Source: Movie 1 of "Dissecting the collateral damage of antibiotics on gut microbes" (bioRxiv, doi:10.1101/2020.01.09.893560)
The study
The authors measure how different antibiotic classes act on common bacterial species of the healthy human gut, grown without oxygen. Part of the work uses time-lapse microscopy to follow individual cells with or without the antibiotic erythromycin.

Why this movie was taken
It is the no-drug control for a companion movie of the same species on a pad with erythromycin. The cells are Bacteroides vulgatus, an anaerobic gut bacterium. They were grown in liquid culture for 3 h at 37 °C, then spotted on a pad of growth medium (MGAM) with 1% agarose, without antibiotic. The slide was sealed to avoid or delay oxygen entry and imaged outside the anaerobic chamber. Single panel, phase contrast with a 60x oil objective; no fluorescent marker. The printed clock runs from 00:00 to 02:45, read here as hours:minutes (the unit is not stated), which gives about 5 min between the 34 frames. Scale bar 5 µm (printed as "uM").

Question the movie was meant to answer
What do B. vulgatus cells look like and do over time on the pad without antibiotic, under these imaging conditions?

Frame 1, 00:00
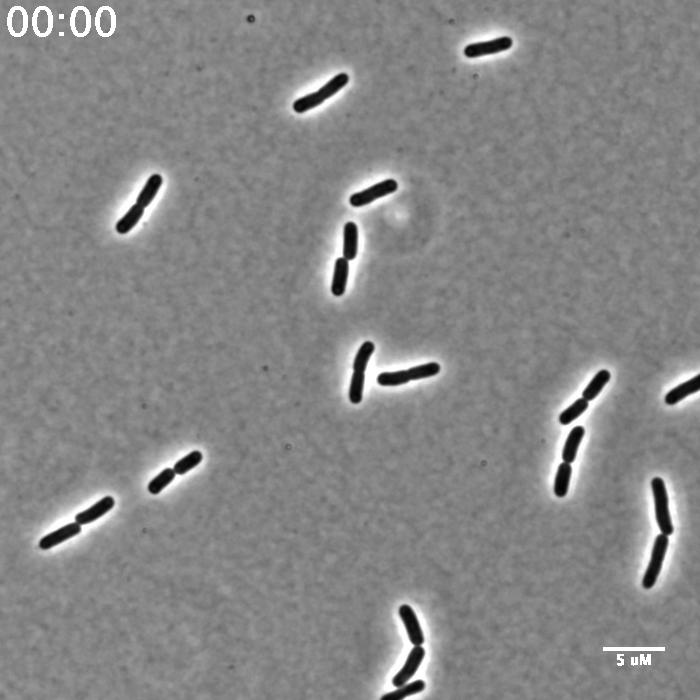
*Bacteroides vulgatus* is a non-motile, Gram-negative rod that lives by anaerobic fermentation in the gut. Rods of this kind typically lengthen by adding envelope material, then build a division septum near midcell, so each division yields two similar daughters. Erythromycin, used in the companion movie, binds the large ribosomal subunit and stalls protein synthesis. This drug-free pad shows what the cells do without that block, and whether the pad, imaging and any leaking oxygen affect them. In related *Bacteroides*, oxygen inactivates key metabolic enzymes and halts growth without necessarily killing quickly, so survival and growth must be judged separately.

At the start, the cells look intact and recently engaged in division. Their bodies are uniformly phase-dark, meaning dense, retained cytoplasm, and none appears as a pale ghost or has a bulging envelope. Several rods about 4–5 µm long show a shallow midcell notch, while many others are pairs joined end to end, some kinked at the junction, where septation is deep or complete but the daughters have not parted. This mix of stages fits a population taken from growing liquid culture. A single frame cannot show whether division is still proceeding; elongation or new constrictions would.

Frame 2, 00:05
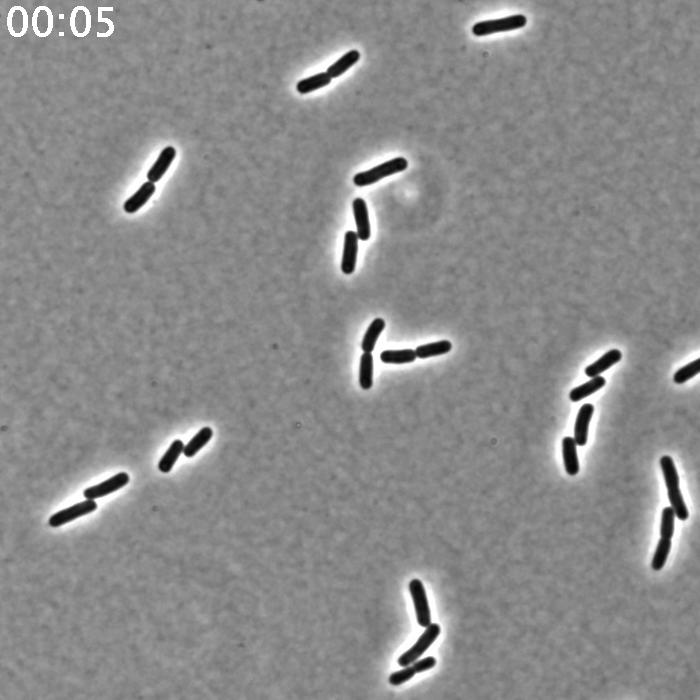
The cells are actively growing and dividing on the pad, which settles the question left open by the first frame. The two undivided rods in the upper part of the field lengthen by roughly a tenth in 5 min without obvious widening, consistent with continued envelope synthesis along the rod. Division also advances: shallow midcell notches deepen into clear junctions in the upper rod and the cell near the centre, while both long members of the right-hand pair gain a midcell constriction, deeper in the lower one. That pair is therefore starting another division before its sisters have moved apart.

Several sister pairs now sit offset, their adjoining poles slipping past each other. As these cells are non-motile, elongation against the confining agarose probably pushes the sisters together until their weak pole-to-pole contact bends and slides. Any oxygen that has entered has not visibly halted growth yet.

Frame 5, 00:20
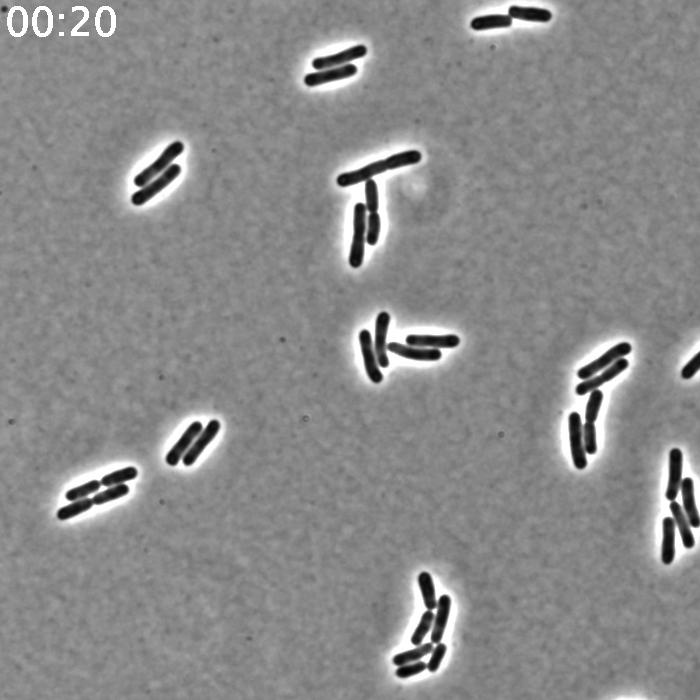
The cells remain in rapid growth, and many complete division. The two upper rods that were undivided at 00:05 have grown by about half, counting both daughters of the one near the top edge, while width stays about the same. That implies a length-doubling time near 25 min. A minutes:seconds clock would make it 25 s, impossible for any cell, so hours:minutes is almost certainly right, although this is fast for an anaerobe.

The right-hand pair becomes four separate cells, and both sisters in the lower-left pair divide almost together. Elsewhere one sister divides while the other is still elongating, so sisters are only loosely synchronized; unequal size at birth or different septation timing could explain this.

Many end-to-end sisters slide past each other until they lie side by side, which strengthens the earlier pushing explanation. Lateral adhesion or confinement by the pad probably helps hold them parallel, starting compact microcolonies. No visible lysis or growth arrest suggests that oxygen is not yet limiting.

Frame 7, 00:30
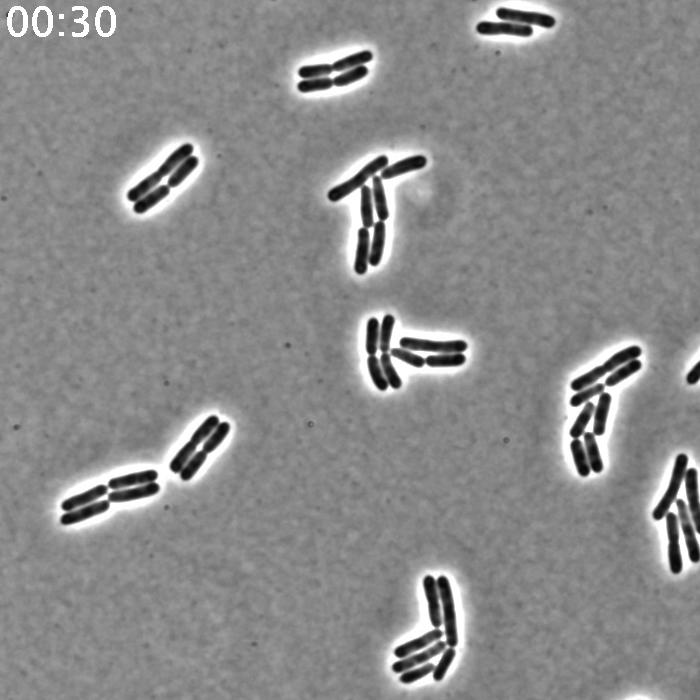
Another round of division runs through the population, and it keeps pace with growth. The visible cells rise by roughly a third in 10 min, while the four cells of the lower-left group, which had just divided, lengthen by about the same proportion without dividing. Length and number therefore agree on a doubling time near 20–25 min on this clock, as expected for balanced growth.

Sister timing is again loose: several side-by-side sisters divide within 5–10 min of each other, but in the central group one rod of the right-hand pair splits while its neighbour only elongates. The rod above the T-shaped group gives visibly unequal daughters, the longer already notched, suggesting that it was starting its next division.

The top sisters keep sliding past each other, whereas several new daughters stay end to end in two-by-two blocks. Their lateral neighbours probably brace the junctions; less supported groups kink instead. No cell lyses, so oxygen still shows no visible effect.

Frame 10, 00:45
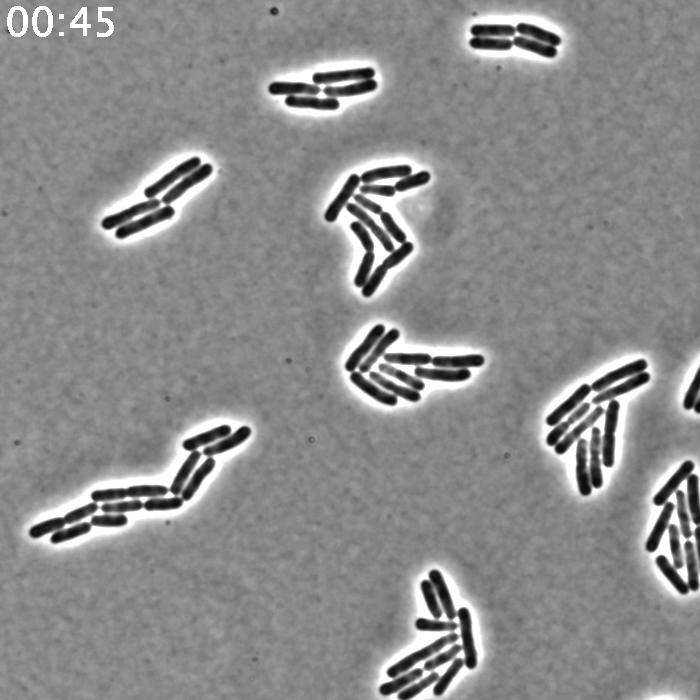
The cells sustain rapid growth, and elongation is now reshaping the microcolonies as well as filling them. The four cells of the group near the left edge each lengthen by roughly half without dividing, while the four in the lower-left group all become eight. Groups are therefore at different phases of a similar cycle, with no obvious slowing. The longer rod above the T-shaped group has divided, supporting the earlier reading of its notch.

The end-to-end blocks do not stay straight: the central block folds into a V, and the upper block's pairs shear past each other. Lateral bracing therefore delays buckling at best, correcting my earlier suggestion. Probably pad friction builds compression as rods lengthen, and the pole junctions yield because they are weaker than the stiff cell bodies. In the bottom group, one new daughter swings sharply outward.

Growth also brings the two lower-left microcolonies into contact. Paler crowded cells keep their outlines and lengthen, so overlapping phase halos are likelier than lysis.

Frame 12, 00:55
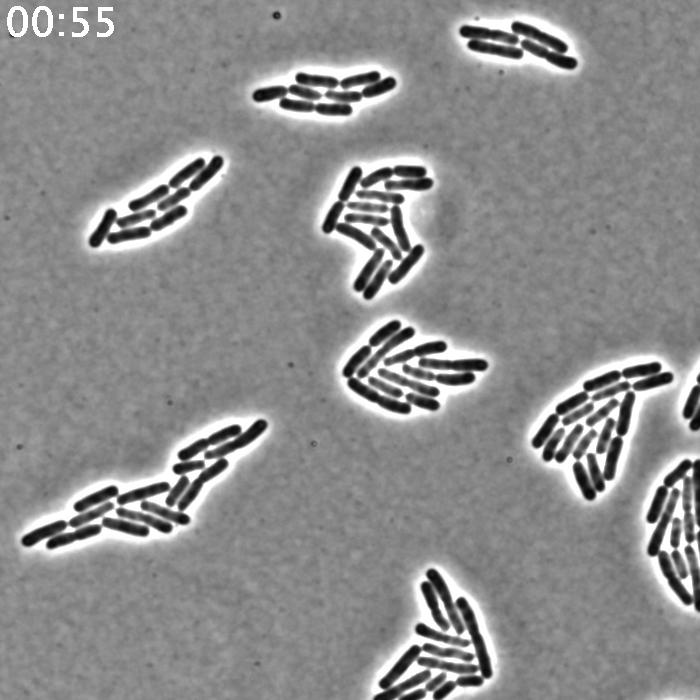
The growth phases seen at 00:45 now swap between microcolonies, as expected if each cell elongates to a similar size and then divides. The four cells near the left edge, which had only been lengthening, become eight, as do the four in the upper group; all eight cells of the right-hand fan divide, its lower arm first. Meanwhile the recently divided eight at lower left only elongate, and the top-right four lengthen by roughly 30%, still consistent with a doubling time near 25 min.

The paler cells inside the fan divide alongside their dark neighbours, which strengthens the halo explanation and argues against a failing interior.

Elongation keeps rotating cells as well as displacing them. One end cell of the left-edge group swings sharply across its neighbours, and oblique rods in the T-shaped group turn into a parallel stack, probably because neighbours pushing on their poles apply torque. No cell lyses or visibly stops growing.

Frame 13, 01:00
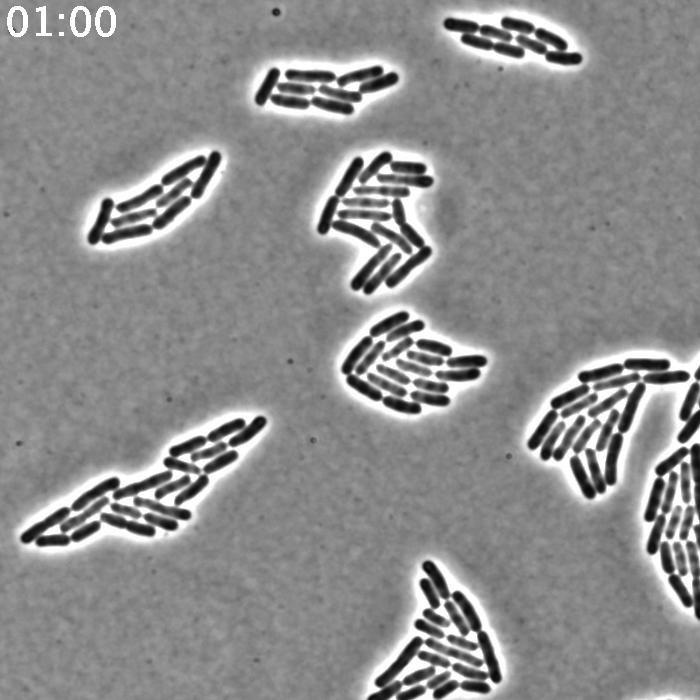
The microcolonies again trade growth phases. The four top-right cells, previously only lengthening, all divide to make eight, while the recently divided rods of the right-hand fan, upper group and left-edge group mainly elongate. The fan stays at sixteen cells, its clearest rods lengthening by about 20%, so elongation shows no sign of slowing. The central group completes its round at sixteen, and most long rods in the bottom group split, although its long left-hand rod still only grows. Relatives thus stay loosely synchronized, probably because they inherit similar size and cycle stage.

Growth also turns the end cells. The upper group's outer cell swings by roughly 50° to lie across the files behind it, and the left-edge group's end cell becomes steeper. Files pushing off-centre on a weakly held end cell probably generate this torque. In the T-shaped group, a side rod divides and immediately kinks at its junction. The fan's advancing tip nearly reaches its right-hand neighbour. No lysis is visible.

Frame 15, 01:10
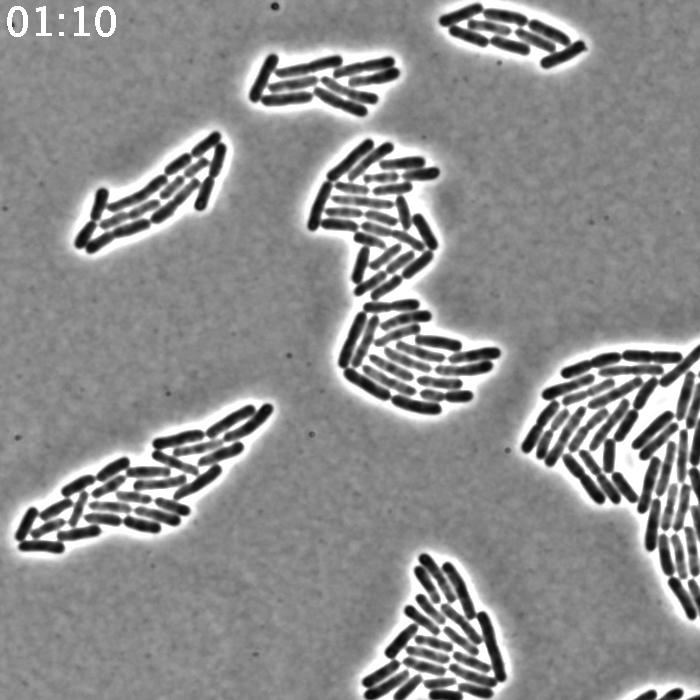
Growth remains exponential-looking, and the phases swap again. The upper eight only elongate, their steep end cell lengthening by about 30% in 10 min, close to the earlier doubling time. The left-edge group starts a division round, and many cells divide in the right-hand fan and the lower-left group. The bottom group's long left-hand rod finally splits, while its long right-edge rod still only grows, so lateness there does not mean arrest.

Division also creates new hinges. The left-edge group's end rods bend once septated, and a lower rod of the fan divides before its outer daughter kinks toward the neighbouring microcolony. In the top-right group, both end cells pivot while still undivided, supporting the torque explanation.

Expansion now brings the T-shaped and central microcolonies together and joins the fan to its neighbour at both ends of their gap, leaving a cell-free pocket between them. The fan's tip rod turns oblique there, probably deflected by that neighbour. Contact has not visibly slowed growth, and no cell lyses.

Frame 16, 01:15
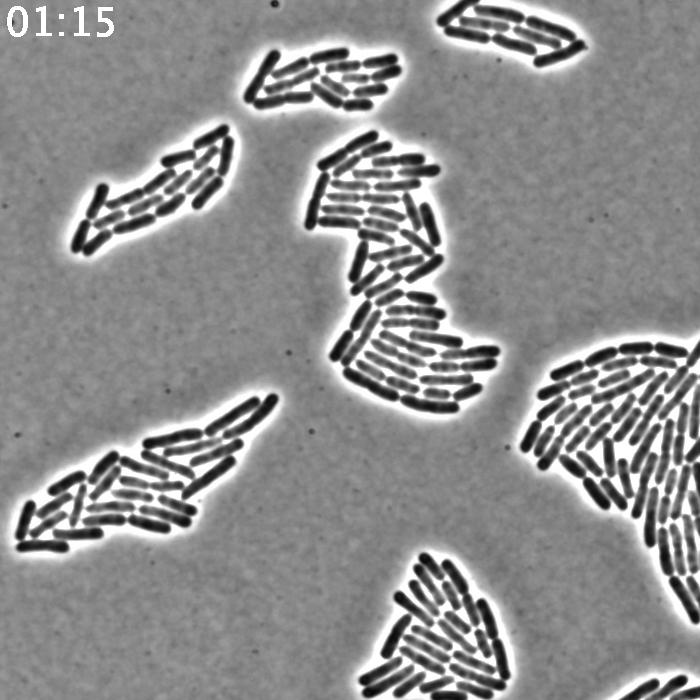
The cells keep growing without visible slowing, and the upper group now enters the division round it had been elongating toward: five of its eight rods divide, giving thirteen cells. Its steep end cell and two others remain undivided, one already notched, so relatives are still only loosely synchronized. The left-edge group completes its round at about sixteen, while the top-right and most lower-left cells mainly lengthen. The bottom group's long right-edge rod finally splits, confirming that it was late rather than arrested.

Growth also fills the pocket left between the fan and its neighbour. It is now packed with oblique rods that grade smoothly between the two microcolonies' orientations. Growth pressure from both sides probably pushes rods into this open space and aligns them. Cells divide on both sides of the T-shaped–central contact, so crowding has not visibly stopped the cycle, and no cell lyses.

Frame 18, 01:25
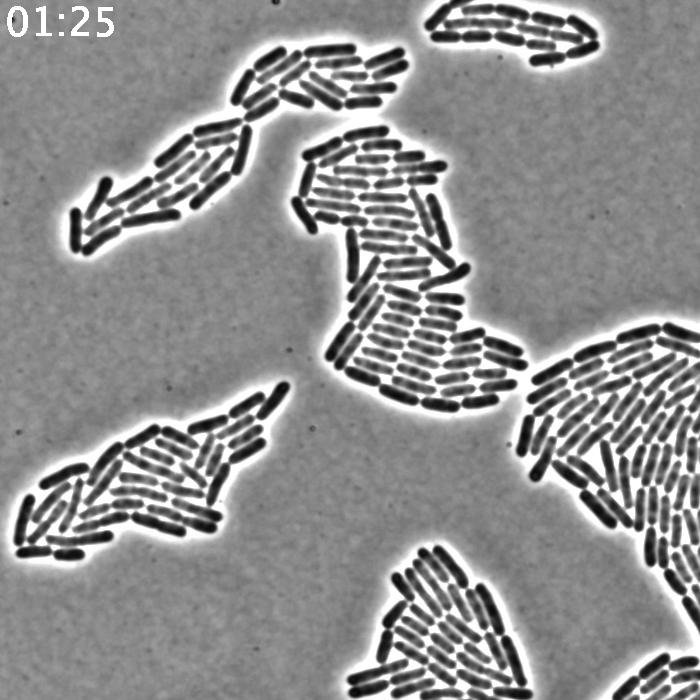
The microcolonies keep growing at about the same rate, and separate colonies are now meeting. The left-edge group, which has just divided, mainly elongates: its clearest edge rods lengthen by about 25–35% in 10 min, near the earlier doubling time. Most of the top-right eight divide, and the upper group's late steep end cell splits, so it too was delayed rather than arrested.

Septation again precedes bending. A long rod on the upper left flank of the merged T-shaped–central colony divides first, then its lower daughter swings outward. The upper group's lower edge rod does the same, and its outer daughter now abuts the left-edge group. The central lobe has also pushed almost against the fan.

Where the T-shaped and central colonies met, oblique rods turn nearly parallel to their neighbours and the narrow waist fills out, probably because growth pressure forces rods into tighter alignment. Cells divide in the crowded central lobe, and none visibly lyses, so neither crowding nor oxygen appears limiting yet.

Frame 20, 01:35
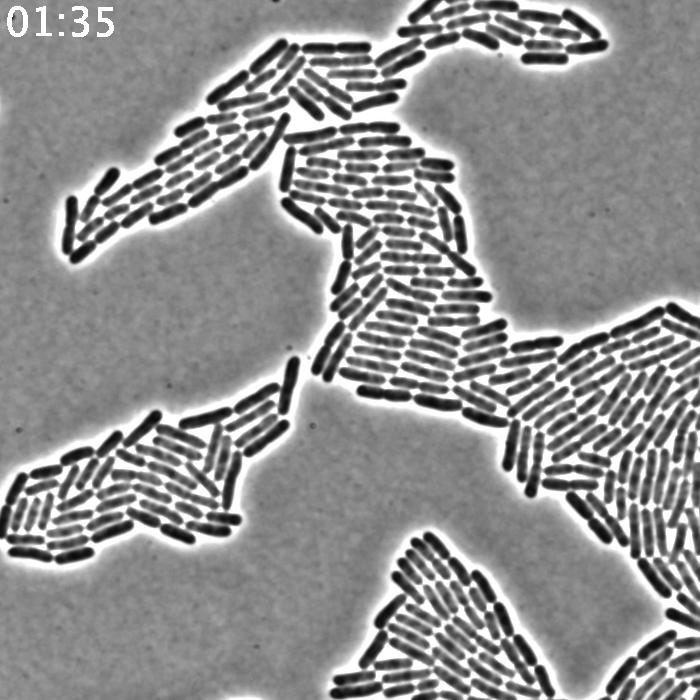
The cells keep their own division phases after their microcolonies merge, so loose synchrony seems to follow ancestry, not position. In the merged T-shaped–central colony, the T-shaped half divides into short rods, while the recently divided central lobe mostly elongates, by roughly 30% in 10 min. The left-edge group nearly doubles in number, mostly in the last 5 min, after its earlier elongation. Growth shows no clear slowing.

Expansion now joins the central lobe to the fan; oblique rods quickly fill the junction, where orientation changes gradually. The left-edge and upper groups also merge, and the upper group reaches the top-right one. On the right flank, a protruding rod divides and its daughters swing nearly into line with their neighbours, so compression can straighten a hinge as well as bend one. The lower-left group's tip rod pivots upright while undivided, probably under torque from files behind it. No cell visibly lyses.

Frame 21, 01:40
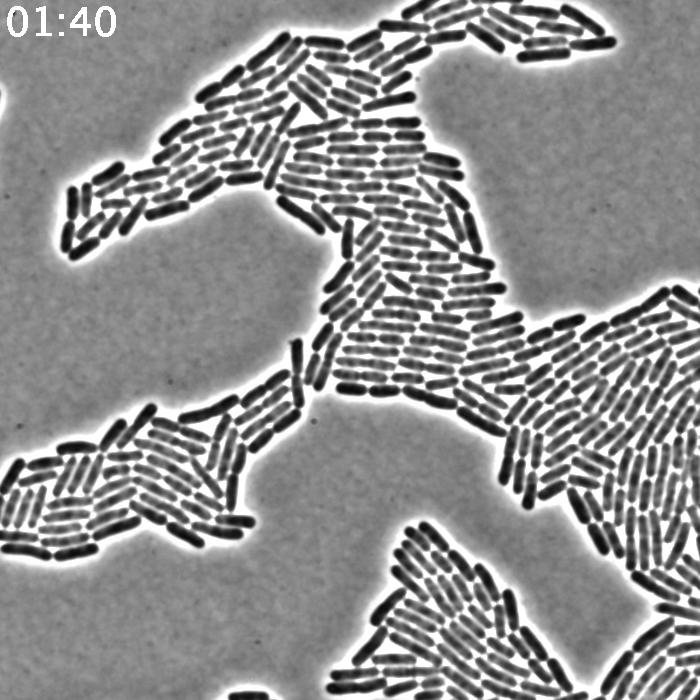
The central lobe now reaches the division round it had been elongating toward, while the recently divided T-shaped half mostly lengthens, although a few of its upper-edge rods split. In the lobe's lower rows many rods are newly notched or divided, and one on its lower edge becomes two. This reversal of phases supports synchrony by ancestry, and crowding still does not visibly stop septation.

Expansion also links the remaining colonies. The T-shaped half closes its gap with the left-edge and upper groups; its upright side rod now lies obliquely beside their end rods, forming a steep boundary between two differently aligned populations. The lower-left group's pivoted tip rod divides and comes up against the central lobe's flank.

On the lobe's right side, an oblique notched rod splits and its outer daughter swings toward the neighbouring stack, again showing that a new septum acts as a hinge that compression can align. The left-edge end rod divides but stays nearly straight, so septation permits bending without requiring it. No cell visibly lyses.

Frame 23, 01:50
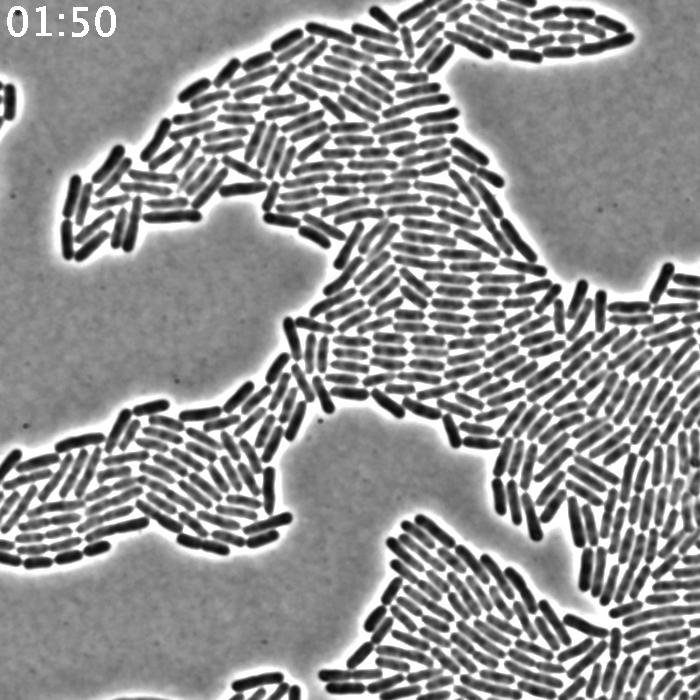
The central lobe completes much of its division round, then begins elongating again: notched rods in its lower rows become short end-to-end daughters within about 5 min, and many have lengthened by 01:50. The top-right group's lower edge rods and the lower-left group's bottom edge rods also split, while the T-shaped half mostly elongates. Growth shows no clear slowing.

Merging now seems to make cells yield sideways. Along the upper edge of the lobe–fan junction, short rods lying nearly along the margin swing upright, one or two by 01:45 and several by 01:50. Compression from the two expanding populations probably buckles the newly septated files toward open space. At the bridge from the lower-left group, parallel files also turn steeper as the tip rods pack against the lobe.

Below, the fan's outward-pointing edge rods swing nearly level and join the population beneath, then meet the bottom group, closing the channel's lower end. No cell visibly lyses; a few paler cells keep their outlines.

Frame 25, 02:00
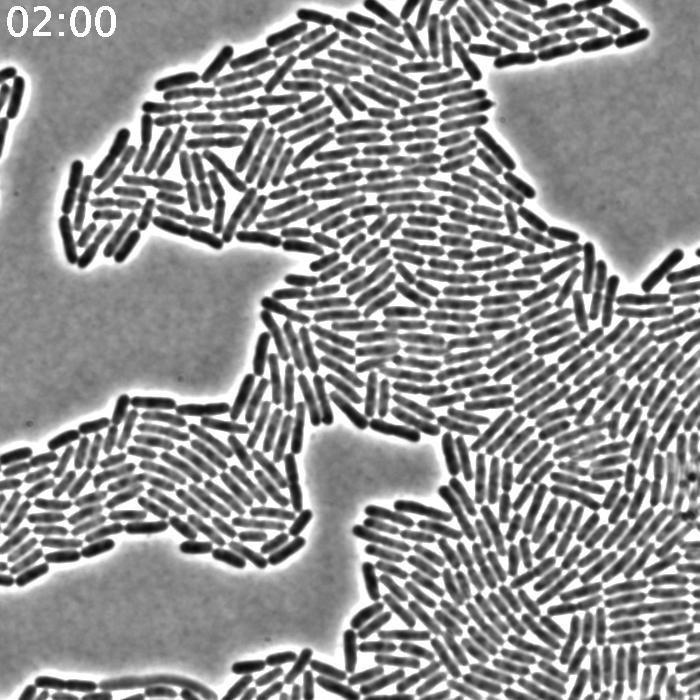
The microcolonies keep growing, and their merging now consumes the space between them. The fan and bottom group close most of their channel by 01:55 and pack it with steep rods by 02:00; the bottom group's leading rods turn nearly level. Growth continues: the top-right tip rod divides, while two rods behind it lengthen by roughly 20% in 10 min.

Around the shrinking bay, crowded rods still yield toward open space. At its upper right corner, a level edge rod swings upright beside its neighbour, and a pair near the lobe's lower edge also ends upright, supporting the buckling explanation.

In the fan's interior, a small patch loses its clear rod outlines and gains dark spots. Pressure has probably pushed some rods up into a second layer, though local lysis cannot be excluded.

A long, curved cell without obvious septa enters from below, more than twice its neighbours' length. It evidently grew without dividing, so septation is not uniform, but the cause is unclear.

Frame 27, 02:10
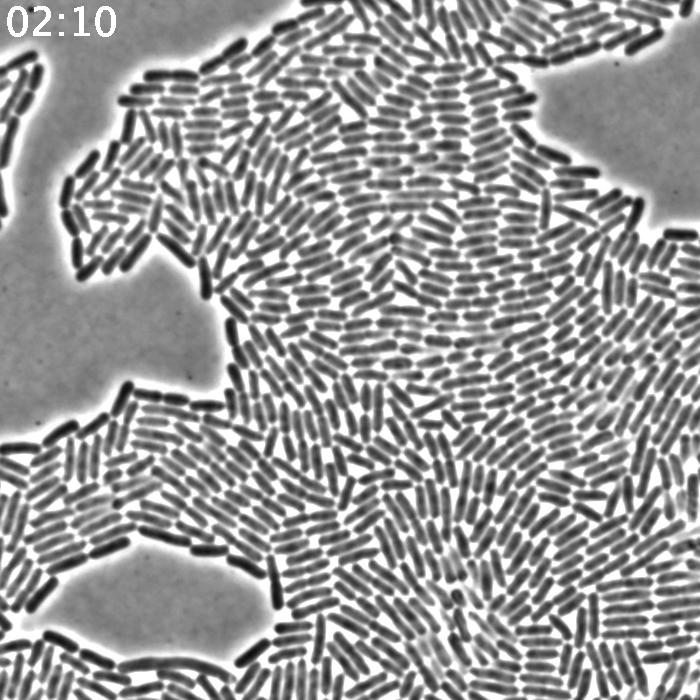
Continued growth now closes the bay between the central lobe, lower-left group and bottom group. The bottom group's level rods reach the lower-left tip by 02:05, isolating a pocket only two to three cells long, which oblique rods fill by 02:10. Rods keep clear misalignment across this new junction, as expected where populations meet faster than growth pressure can align them. The larger space below is now almost ringed by cells.

In the lobe, many long, notched rods become short end-to-end daughters, so another division round proceeds despite crowding. On the left flank, level edge rods swing steeply as cells fill the concave corner.

Several more interior patches blur, with dark short rods overlapping paler outlines near the lower centre. Their spread favours pressure forcing rods into a second layer, over isolated lysis, but focus alone cannot prove it. The long curved cell remains intact, without a clear septum.

